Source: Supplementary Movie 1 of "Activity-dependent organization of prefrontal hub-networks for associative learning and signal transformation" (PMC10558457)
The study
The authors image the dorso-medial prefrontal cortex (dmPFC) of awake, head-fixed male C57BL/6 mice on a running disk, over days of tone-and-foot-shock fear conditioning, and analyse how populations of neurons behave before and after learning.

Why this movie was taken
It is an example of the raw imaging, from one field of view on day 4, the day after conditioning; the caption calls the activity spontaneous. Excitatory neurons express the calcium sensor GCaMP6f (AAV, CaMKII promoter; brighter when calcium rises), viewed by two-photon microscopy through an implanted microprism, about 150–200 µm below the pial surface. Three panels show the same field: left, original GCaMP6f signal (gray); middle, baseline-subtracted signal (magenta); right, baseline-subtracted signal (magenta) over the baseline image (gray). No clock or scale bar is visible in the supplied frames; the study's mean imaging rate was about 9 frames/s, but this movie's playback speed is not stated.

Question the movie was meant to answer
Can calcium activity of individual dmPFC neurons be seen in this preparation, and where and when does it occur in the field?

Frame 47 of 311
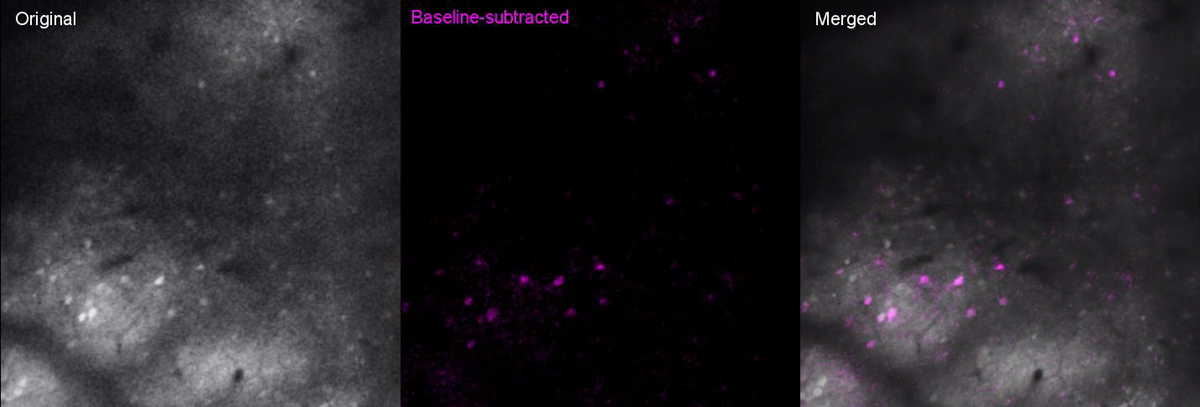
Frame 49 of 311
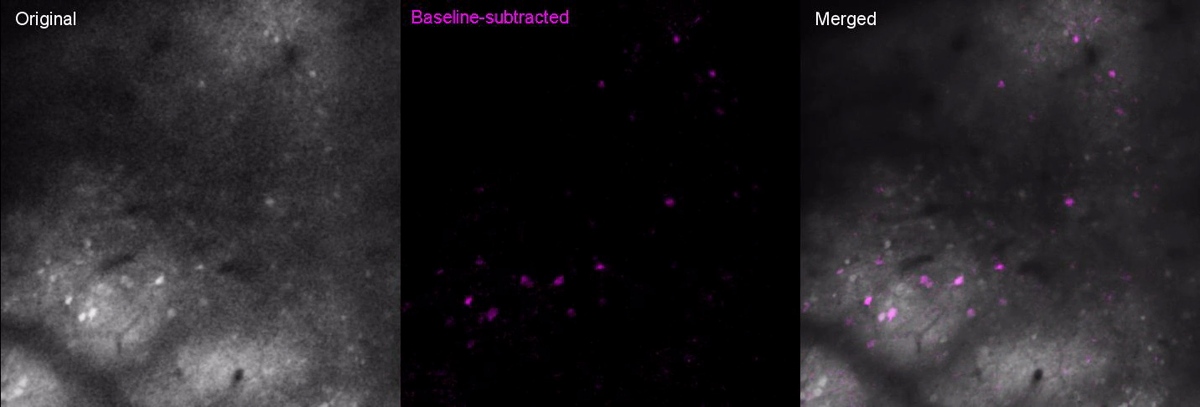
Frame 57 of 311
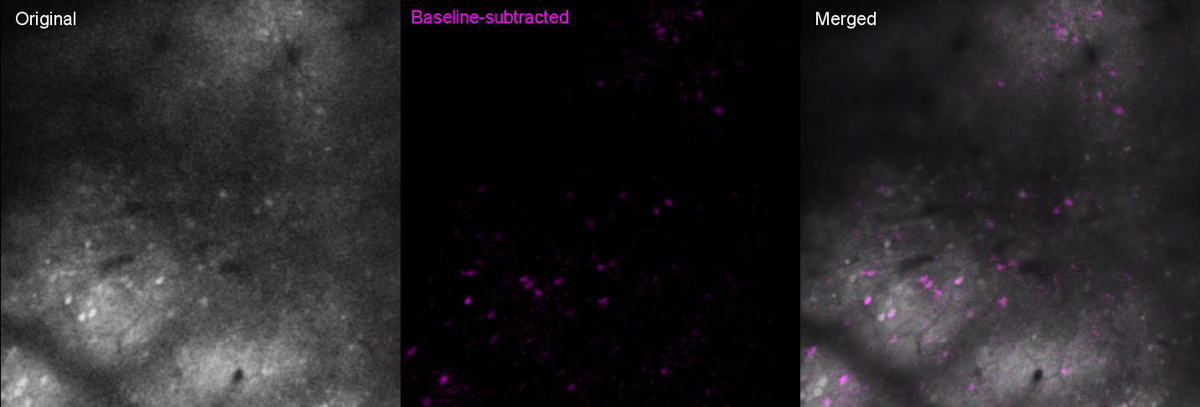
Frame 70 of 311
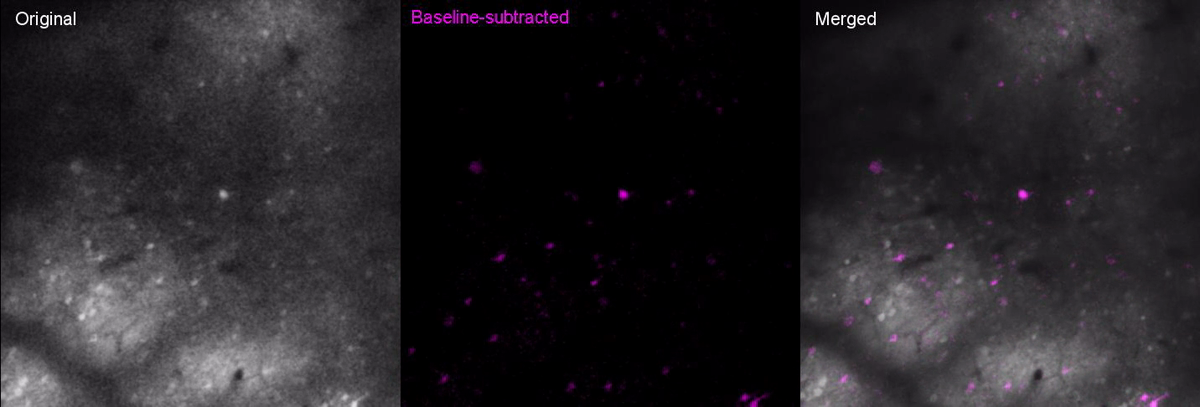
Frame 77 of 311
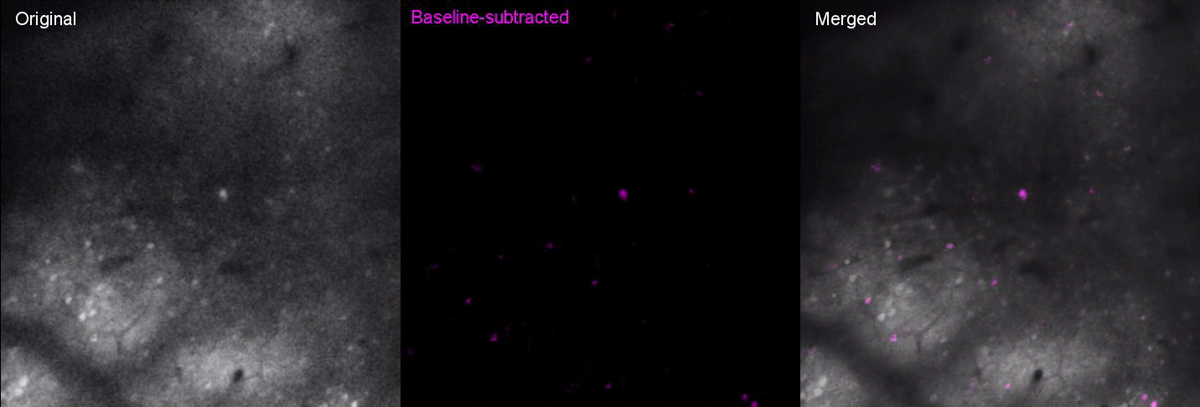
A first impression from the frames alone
The same neuron shows a calcium-filled process in one bout but not in another of comparable somatic strength. Seen: the margin neuron is strong near frame 107 with no clear attached process, but a thin process extends from its soma at frames 284–288. The flank neuron is bright without an obvious process at frames 49–57, then shows a long curved one at frames 293–302. At frame 293 the process is already distinct while the soma is dimmer than at frame 302. Known: spikes invade dendrites to a variable extent, which depends on inhibition, dendritic excitability and local synaptic input, and dendrites can generate local spikes. Inference: dendritic recruitment may have changed between bouts, perhaps with network state. In the flank cell the process may lead or match the soma. The main rival is a small focus change, because both processes appear late, within about 20 frames of each other, as might happen if the plane had moved slightly.

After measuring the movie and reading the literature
Dendrite "appearing later": two cells, probably plus timing
Of two brain cells said to light up a side branch in only one burst of activity, one is really two touching cells, and in the other the branch fades while the cell body stays bright, so the two moments compared were probably not equivalent.

The first reader saw two neurons fire in separate bouts, with a calcium-filled process only in the later one, and inferred that dendritic recruitment had changed. The named frames do look like that. Of the two cells, the inference fails in one and is not established in the other.

What goes against my reading comes first. In the margin cell, at matched times after somatic half-rise, the process is larger in bout 3 than in bout 2 at 8 of 8 lags, with uncorrected p below 0.05 at 2 of 8; the proximal segment shows a similar excess (p 0.056). A somatic rise at 31-36 has no significant process (p 0.15). Vessel contrast drifts slightly over the movie, so a small focus change is not excluded. Tests that would settle this, a z-stack, a red fill and unsmoothed data, cannot be run. My Movie 2 screen missed the known processes in Movie 1, so there is no repeat test.

The flank "neuron" is two sources. Its bright body lies 3.5 to 4.5 pixels apart in the two bouts, while the field is registered to 0.1 pixel and three landmark cells shift by 0.1, 0.1 and 0.8 pixels. In 8 of 8 whole-movie factorisations at ranks 2 to 5, one footprint carries the process and one does not. The process-free source peaks at frame 51, when process contrast is -1.0; the other peaks at 297, with +26.5. The latter was already active early with its process (17-24, +13.3, p 0.0075), although an earlier window is not significant (6-10, p 0.105) and early-only fits of this weak source are unstable.

The margin neuron behaves mainly as one source, though a rank-5 fit adds a second that is strongest at 31-36. Process contrast exceeds displaced control lines near 3 of 3 strong somatic peaks (10.1, 12.3, 11.0; p 0.015-0.045, uncorrected). It falls afterwards in 3 of 3 (p 0.020 or less). In bouts 1 and 2 the soma also fell, by 25-31%; in bout 3 it did not. At frame 107 the process has already gone (1.4) with the soma at +74. Comparing 107 with 284 is therefore not phase-matched. The bout-3 excess is confounded by a neighbour active in the background strip just before that bout.

Positions, contrasts and falls are seen. That the process is a dendrite, and that its faster fall is kinetic, is untested here; slower somatic than dendritic kinetics are published (PMC6974354), as is contamination by adjacent cells (PMC8815790). The source paper's four figures treat neurons as outlines, and its text does not mention dendrites. I score it low: an identity error in one cell and a probable phase mismatch in the other.

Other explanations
(a) Bout-dependent dendritic recruitment. Flank: rejected, different sources. Margin: about 12%; for it, bout 3 exceeds bout 2 at 8 of 8 matched lags and proximally (p 0.056); against it, similar common-baseline ratios at the peak (0.15, 0.16, 0.19), a confounded pre-bout-3 baseline, and no excess in the middle or distal segments. 
(b) Focus change: resting-texture correlations 0.79-0.84 with similar sharpness (5.47-5.65), but the vessel/tissue ratio drifts 0.81 to 0.74, and late epochs correlate slightly less with early ones (0.79-0.80) than neighbouring epochs with each other (0.81-0.84). A small slow axial shift is not excluded; no z-stack or red fill to test it. About 8% as main cause; could contribute to the bout-3 excess. 
(c) Process leads soma: half-rise differences +0.3, -0.7, +0.8 frames in a smoothed movie; untestable at this resolution, not supported. 
(d) Motion explains the flank jump: field within 0.1 px, landmarks 0.1-0.8 px; rejected. 
(e) Margin process is a passing fibre or neuropil: about 10%; contrast is against parallel strips, but signal is weak. 
(f) Display/baseline subtraction artefact: measured in the Original panel; unlikely.

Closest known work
PMC6974354 (opened), nearest: V1 layer 5, GCaMP6; soma and dendrite events highly coupled, about 40% of somatic events attenuate towards the tuft, kinetics slower in soma than dendrites. Same: process fades before soma. Differs: different layer, area and compartment, and properly quantified there. PMC8815790 (opened): false transients from neighbouring cells and dendrites, unmixed by NMF; same principle as the flank pair. PMC8060029, PMC9233502, PMC5504123: search listing only, not opened. Left as new: nothing established.

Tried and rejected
Field drift; landmark shift (one cell 0.8 px); focus proxies (small drift seen); process lead (inconclusive; bout-1 process half-rise failed); NMF rank/seed/early-only (early-only unstable for the upper cell); margin NMF (one main soma source in all bouts, extra early source at rank 5); segment-wise contrast (noisy); phase-matched comparison (leans towards bout 3); Movie 2 screen, discarded after failing its positive control. Cannot be run: z-position, calcium-independent fill, raw unsmoothed data.

